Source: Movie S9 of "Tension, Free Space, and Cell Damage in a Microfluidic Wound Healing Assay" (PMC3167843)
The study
The authors grow confluent sheets of mouse mammary epithelial cells in a fibronectin-coated microfluidic channel. Parallel laminar streams carry trypsin over one strip of the sheet and medium over the rest, so cells are removed from that strip without scraping. They then follow how the remaining sheet behaves and compare it with a classical scratch wound.

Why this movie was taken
It follows a dense sheet (over 3000 cells per square mm) after the central strip was cleared with trypsin. It is a brief part of a longer recording (Movie S8), shown slowed down and with finer time resolution. Single brightfield view, with no fluorescent marker; the cell-free strip lies between sheet on the left and right. The printed clock (h:min:s) runs from 00:06:00 to 01:30:00 over 43 frames, about 2 min apart if evenly spaced. Scale bar 100 µm.

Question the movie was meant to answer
How do the cells at the edge of the cleared strip, and those further back in the sheet, move and change shape over this period, and in which directions?

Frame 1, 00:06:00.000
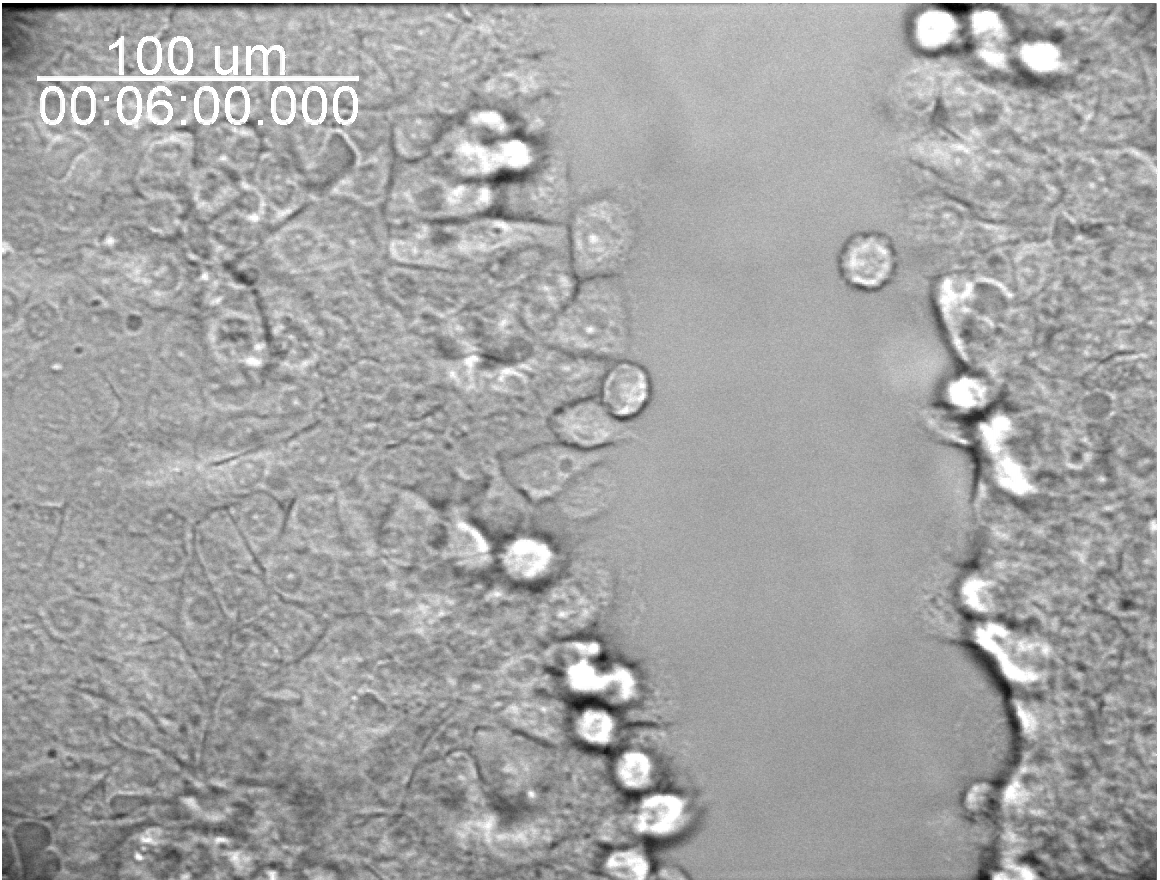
A mouse mammary epithelial sheet borders both sides of a roughly 110 µm strip from which trypsin has released the cells. In such sheets, cadherin junctions tie neighbours together and to their actomyosin, while integrins hold each cell to fibronectin. Trypsin cuts these surface adhesions, so cells detach largely without the tearing caused by a scratch. Surviving edge cells then have a side with no neighbour. In other epithelia, such cells extend Rac- and Arp2/3-driven lamellipodia and can pull followers along, whereas a sheet under net contractile tension can instead recoil. Dense packing may also let compressed cells spread outward. The movie tests which response wins, and how far it reaches into the sheet.

At 6 min the sheet behind both edges is still packed, and the strip is bare apart from one rounded cell. Bright, rounded cells line both margins; they have probably lost much of their adhesion to trypsin, though some could be dying. On the left, several edge cells are already flat, with thin, faint margins reaching onto the free substrate. The lower right edge is instead a thick, smooth, concave arc, which suggests a taut or raised border. One frame cannot show the direction of movement.

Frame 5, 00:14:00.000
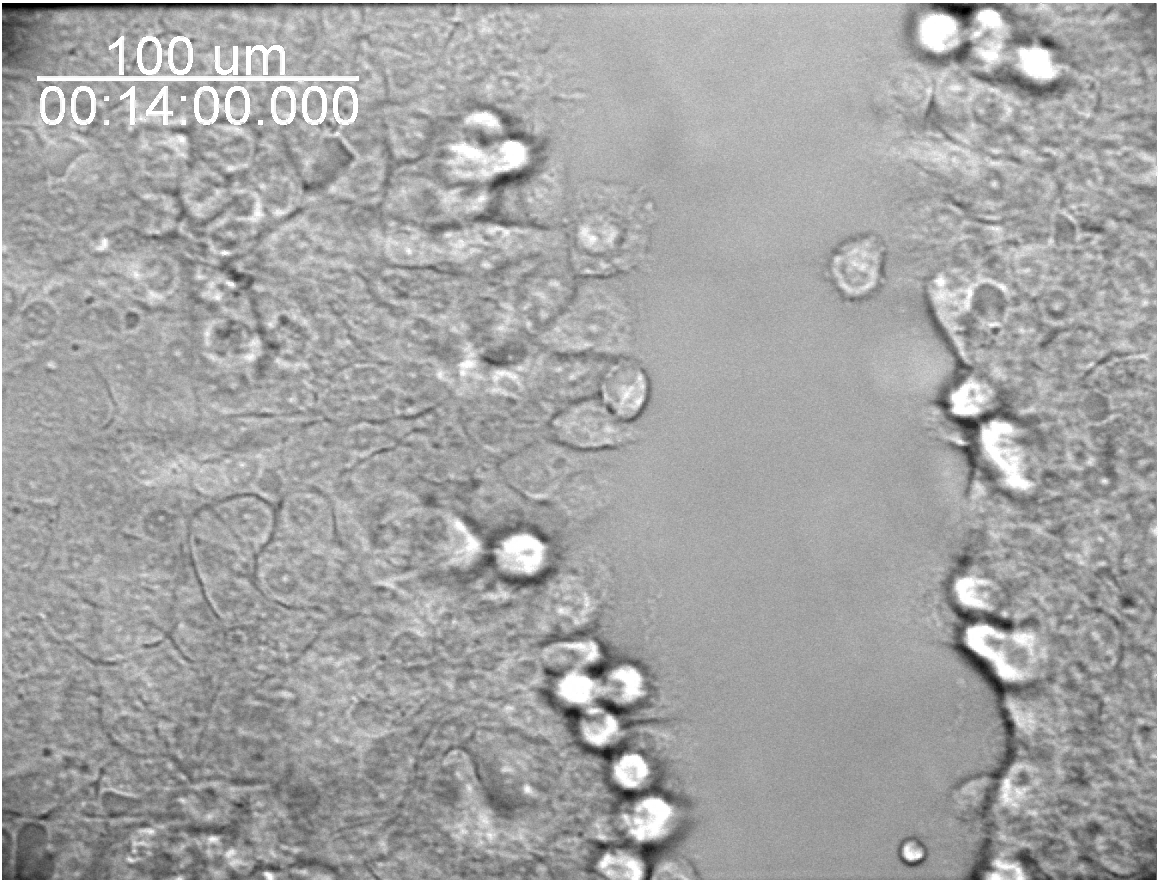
Edge cells spread onto the free fibronectin while the left sheet behind them already slips the opposite way. The upper-left edge cell pushes a ruffled, granular margin roughly 7 µm into the strip within 8 min, and a fainter lower-left lamella gains about 5 µm, while nuclei and the rounded cells nearby stay almost in place. That fits actin polymerisation driving lamellipodia (probably Rac–Arp2/3).

The lone cell in the strip turns from round to angular, so it is probably re-attaching through integrins. It also shows that spreading needs no push from neighbours. At the lower right, a rounded edge cell flattens into a flap, and the concave arc itself edges about 2 µm into the strip, so any tension there does not block advance.

Left followers, from just behind the edge to about 180 µm back, shift together by about 1.4 µm away from the strip. Deep right cells stay put, so this is not drift. The pull of contractile tissue farther back, or a push from spreading submarginal cells, could cause it. Some straight outlines also become curved loops, so junctions are being reshaped as they move.

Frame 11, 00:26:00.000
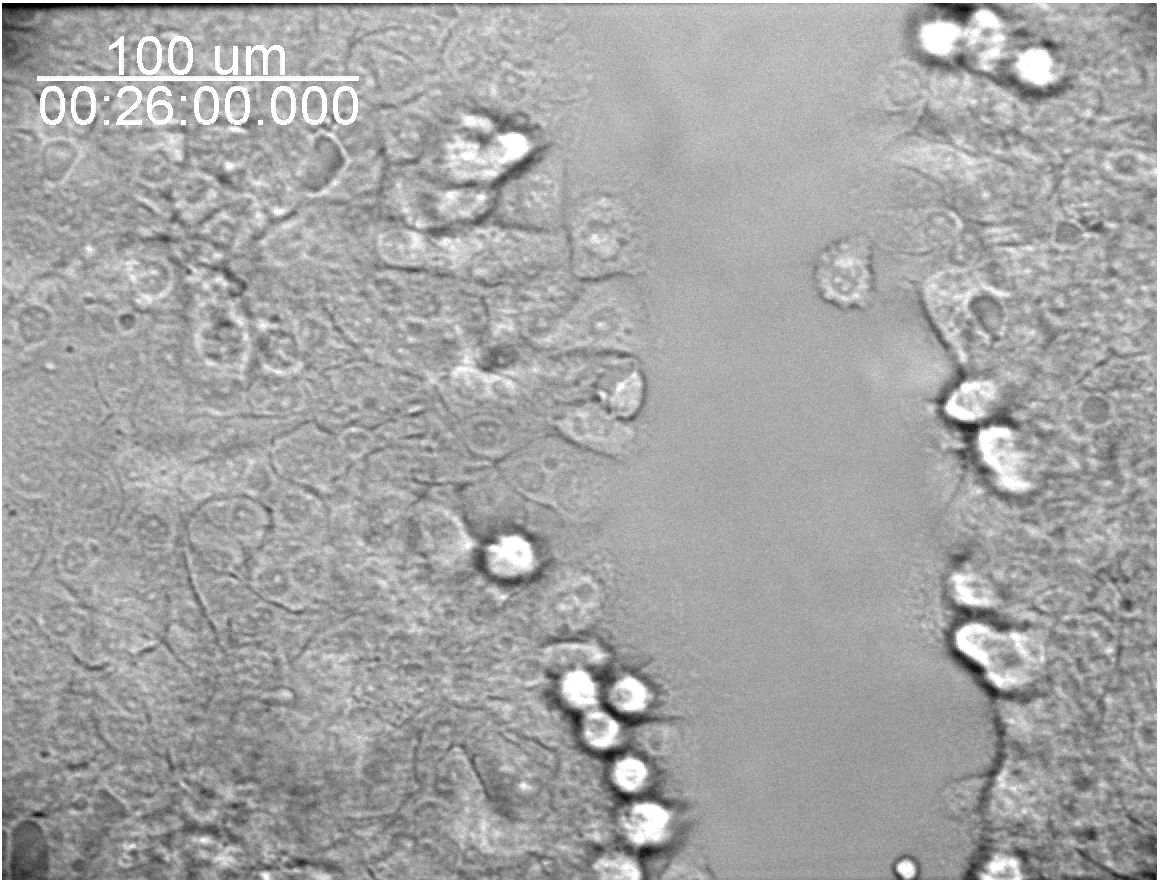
Both margins now move into the strip, mostly because flat cells spread, while the left sheet keeps sliding backward. At the lower right, the concave arc advances roughly 3 µm, so this border, even if taut, is not recoiling. At the lower left, the thin ruffled lamella gains about 7 µm in 12 min, and a faint nucleus becomes visible in a flat cell ahead of the bright rounded cells, which hardly move. Those cells therefore probably sit on or behind the true front, poorly attached, and do not lead it.

Advance is uneven: the upper-left cell flattens without extending its ruffled margin further, perhaps because new adhesions are maturing. The lone cell forms short spikes and shifts about 4 µm away from the right edge, showing cell-autonomous motility.

Deeper on the left, the curved junctions persist and further outlines emerge as these cells travel about 1–2 µm away from the strip, deep cells slightly more than those near the edge. Leaders towing the sheet would move followers the other way. Deep right cells still show no net movement, so the response is lopsided.

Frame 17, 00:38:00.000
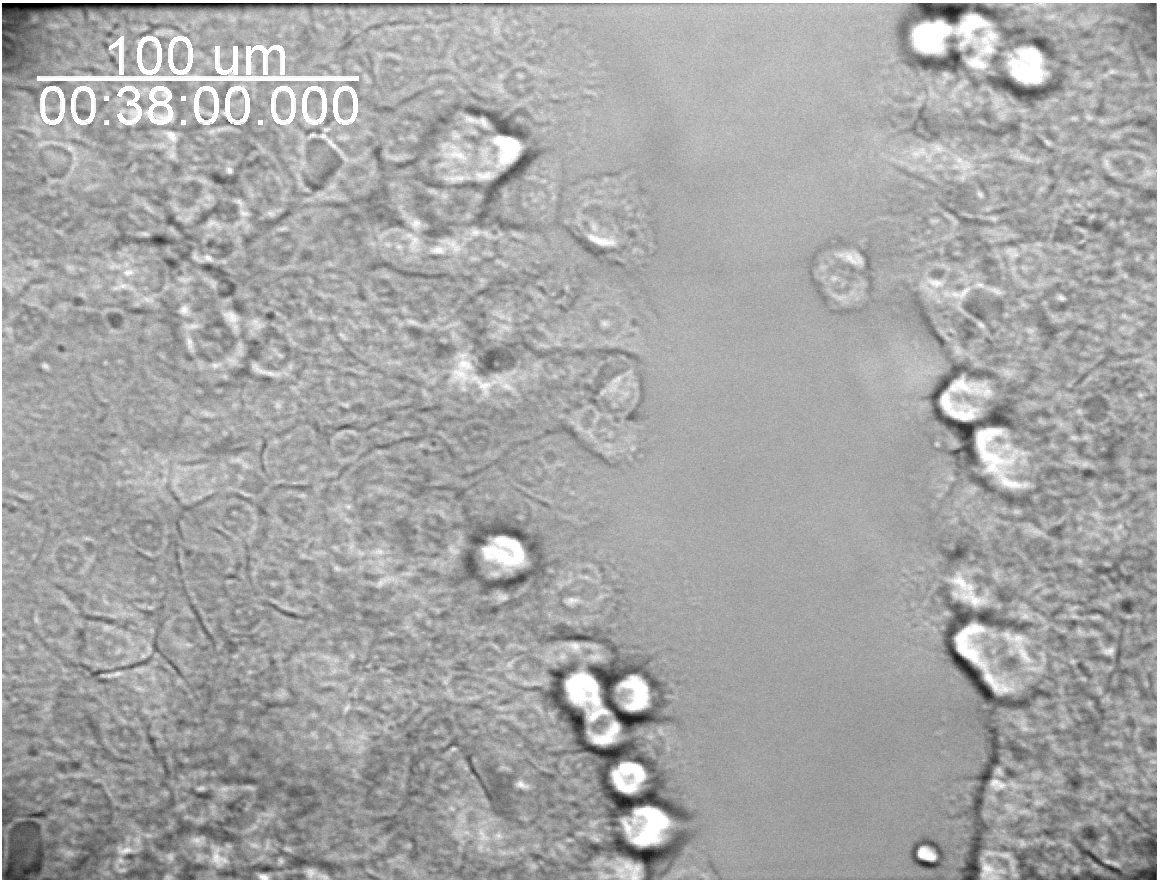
The sheet is still gaining ground by flattening at its edges while its left interior slides away from the strip. The thin lower-left lamella creeps forward about 5 µm. The upper-left edge cell breaks its 12 min pause only slightly: its ruffled front gains about 2 µm, but its formerly straight rear border becomes curved and oblique. It is probably renegotiating cadherin contacts while integrins grip ahead, though whether it is starting to detach is unclear. Farther down this edge, a cell just above the rounded row spreads and its nucleus becomes clearer and shifts slightly toward the strip.

Deeper on the left, the curved loops sharpen into polygons meeting at distinct corners, and a thick, fan-shaped cell behind the edge loses its bright rim as nuclei appear there. These followers move a further 1–2 µm backward. The cells are probably spreading and redrawing their shared borders as they go, with crowding relief or contractile pull both possible.

The right margin advances about 2 µm into the strip. Deep right cells do not move, so drift does not explain this or the backward motion on the left. The lone cell loses its spikes and barely travels, so protrusion alone does not guarantee sustained migration.

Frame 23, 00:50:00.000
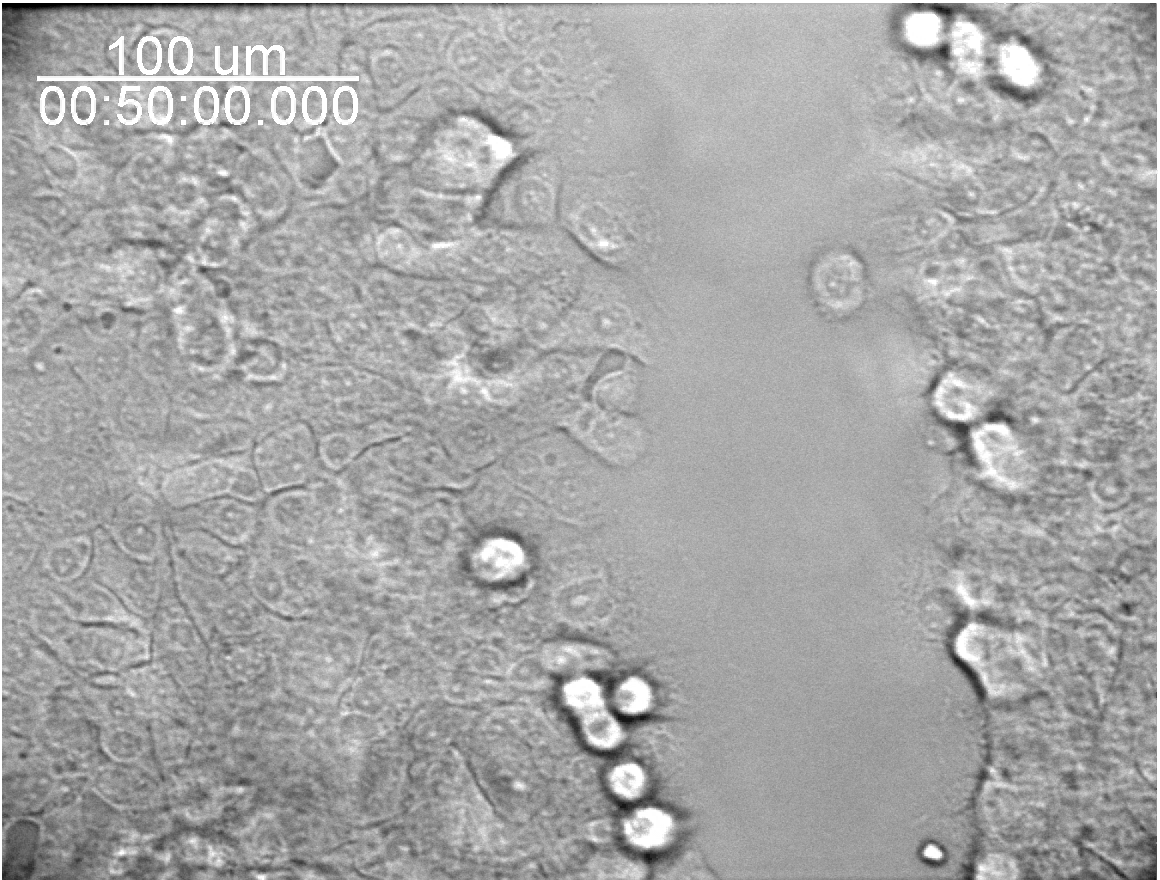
The right margin now shows the same arrangement as the left: flat cells advance beneath or ahead of the bright, rounded ones. Just in front of the large bright edge cell, a nucleus becomes clear within a thin granular lamella by about 44 min, and the bright cell itself loses some of its rim as it thins. Below it, the smooth concave arc becomes fainter and scalloped while moving another 2 µm into the strip. Higher up, a straight dark border also fades. A continuous actomyosin cable should keep the edge smooth, so thick borders flattening into separate lamellae, probably Rac-driven, fits better.

On the left, the upper edge cell thins while its front gains little, whereas the lower-left lamella gains about 5 µm. Behind the edge, the fan-shaped "cell" resolves into at least two, separated by a new distinct border. Deeper cells sharpen into a chain of polygons and shift together away from the strip, by about 1.7 µm far back but only 0.7 µm near the edge. The tissue between is therefore being stretched across the strip axis, which fits spreading near the edge pushing followers back, or contraction farther back drawing them in. It does not look like pulling by leaders.

The lone cell rounds up and stays put, perhaps because its adhesion is still weak.

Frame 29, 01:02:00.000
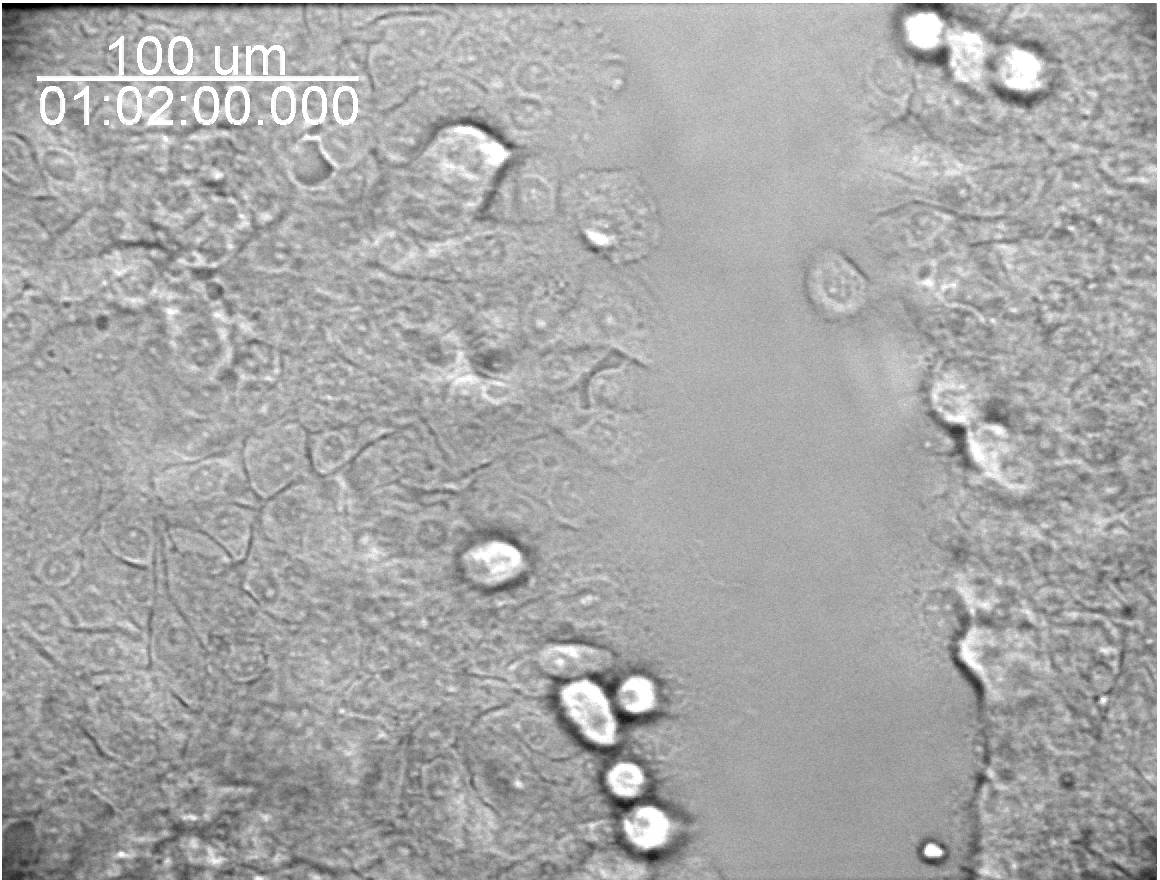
The lower-left edge is the fastest part of the front, advancing through lamellae so thin they barely show. A faint ruffled front creeps roughly 6–8 µm further in 12 min, to some 35–45 µm ahead of the nuclei behind it, which stay almost put. Actin-driven protrusion on fibronectin therefore outruns the cell bodies. These lamellae also extend beyond the bright rounded cells, strengthening the view that those do not lead.

Two of those rounded cells, clearly separate at 6 min, coalesce: by 52 min the waist between them is nearly gone and a smooth oval remains. Cell fusion, re-merging of incompletely separated sisters, or very tight packing could each do this; no membrane marker decides.

The upper-left edge cell rounds its outline by about 54 min without gaining front, and its rear border collapses to a small bright fold, suggesting it is loosening from its neighbour. At the right, the large edge cell keeps thinning behind the flat nucleated one.

Deeper left, polygons sharpen and continue backward, by about 1.5 µm far from the strip but only about 0.5 µm near the edge. This argues against forward pulling; contraction deeper in the sheet or spreading between it and the edge is more likely. The lone cell turns angular again, cycling between gripping and releasing.

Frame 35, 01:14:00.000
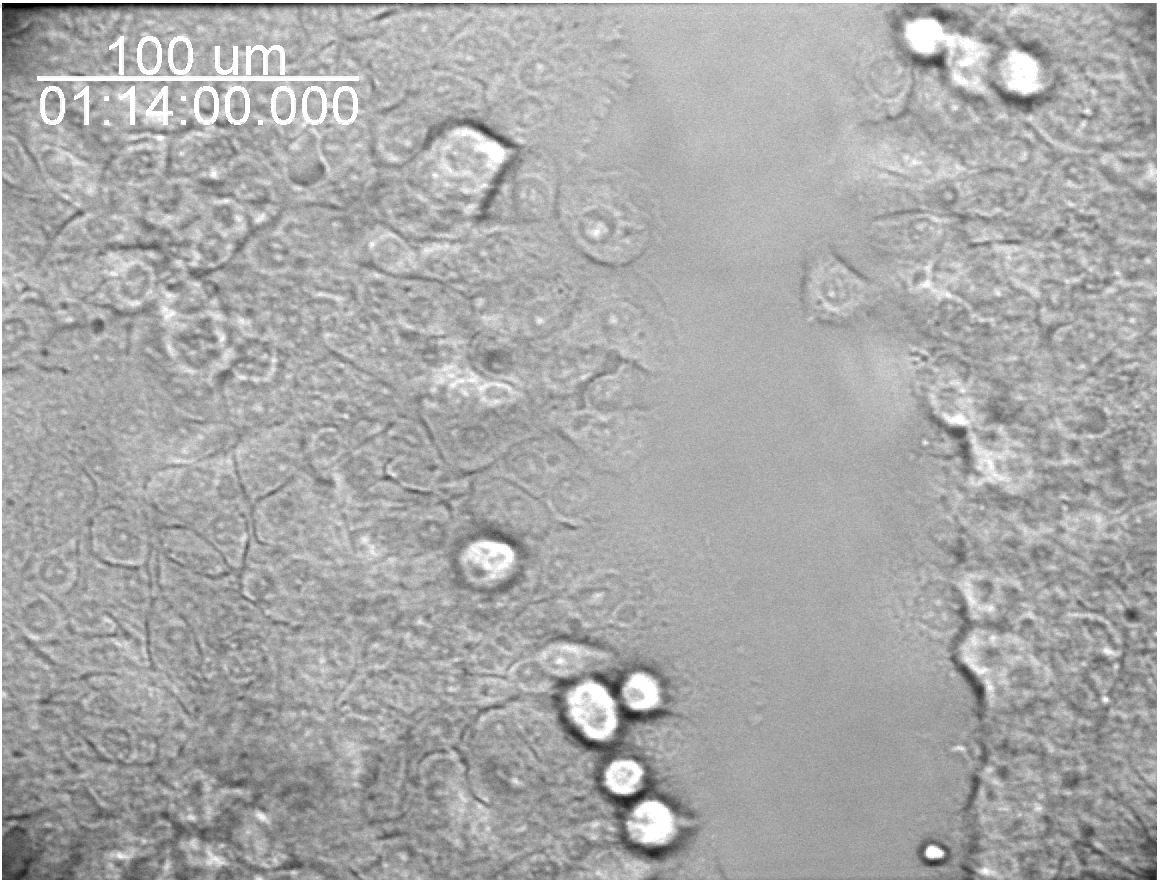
The sheet is now trading height for area: thick edge cells flatten into nucleated, spread cells, while backward sliding of the left followers slows. The upper-left edge cell shows the flattening best. Its bright rear fold is gone, a nucleus with nucleoli appears, and its rear border settles against the cell behind while its front holds. That weakens my reading that it was detaching; it is more likely re-forming contact. The cell just below extends a thin, arched lamella about 5 µm into the strip, with its nucleus nearly still, so protrusion continues to lead.

On the right, the bright edge cells thin and nuclei emerge behind the lower border, which hardly moves. The lone cell spreads into a triangle with a tip toward that margin, without travelling.

Deeper left, a junction near the edge curls into a loop and polygons keep reshaping. Most patches of this sheet still move away from the strip, by about 1 µm far back and 0.3 µm near the edge in 12 min. Nuclei sharpen widely, partly perhaps from focus. A movement that fades while cells flatten fits a relaxation, of crowding or of tension, better than leader-driven pulling.

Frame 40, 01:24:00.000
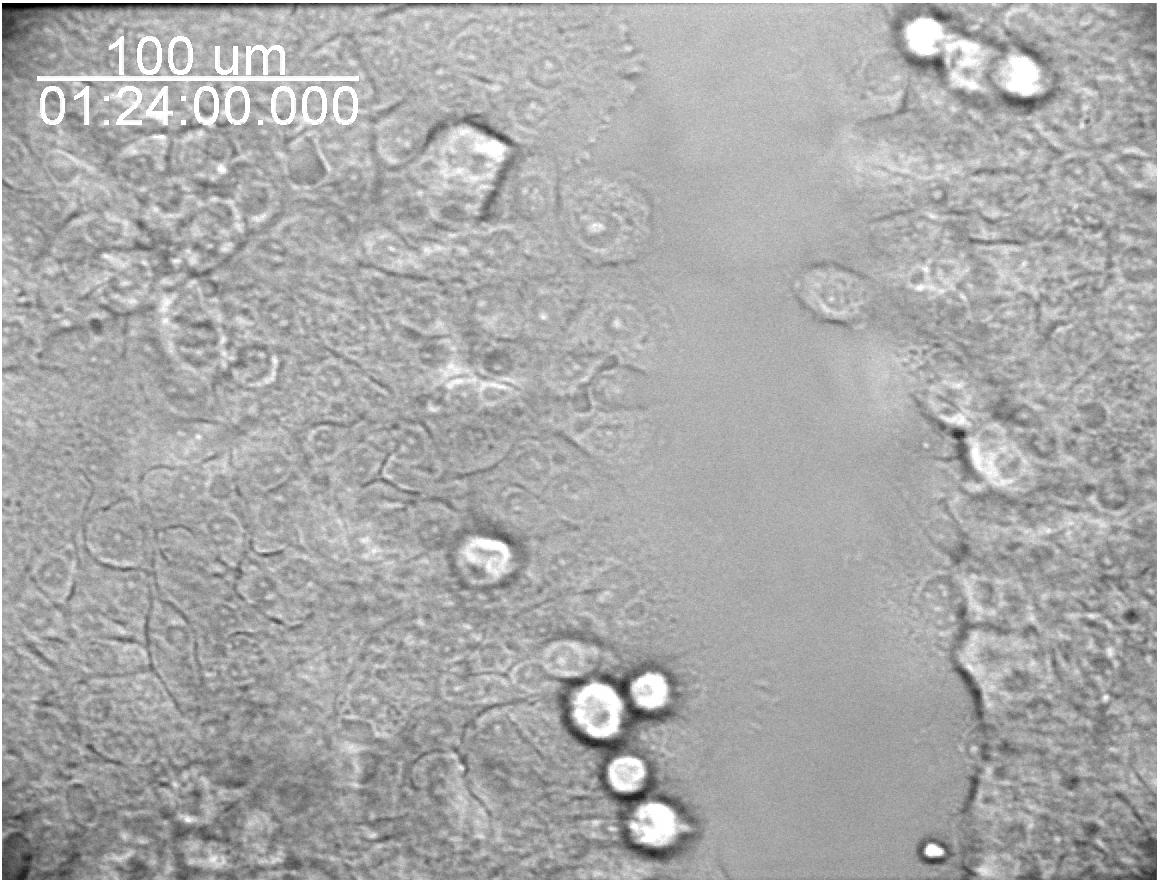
The edge keeps protruding in short, local pushes while cell bodies stay nearly fixed. At the top left, the ruffled front becomes coarser and gains about 3 µm, which fits renewed actin-driven extension, and faint ruffles persist well ahead of the lower-left rounded cells. The upper-left edge cell, in contrast, holds its front.

Beside the rounded cells, a pointed, bright cell loses its shine and spreads into an oval with a clear nucleus, so it is probably still gaining adhesion. The neighbouring bright oval, formed from two rounded cells, becomes nearly spherical. Relaxing to one smooth body argues for merging rather than mere contact, though overlap remains possible.

Flattening is not one-way: on the right, a diffuse bright edge cell gathers into a compact, sharply outlined oval, probably through contraction or lost grip. The lone cell likewise pulls in its corners without travelling.

Deeper left, one polygon rounds and other junctions bend or lengthen. The backward slide of this sheet has almost died out, to about half a micrometre in 10 min far back and nothing measurable near the edge, with no forward movement yet taking its place.

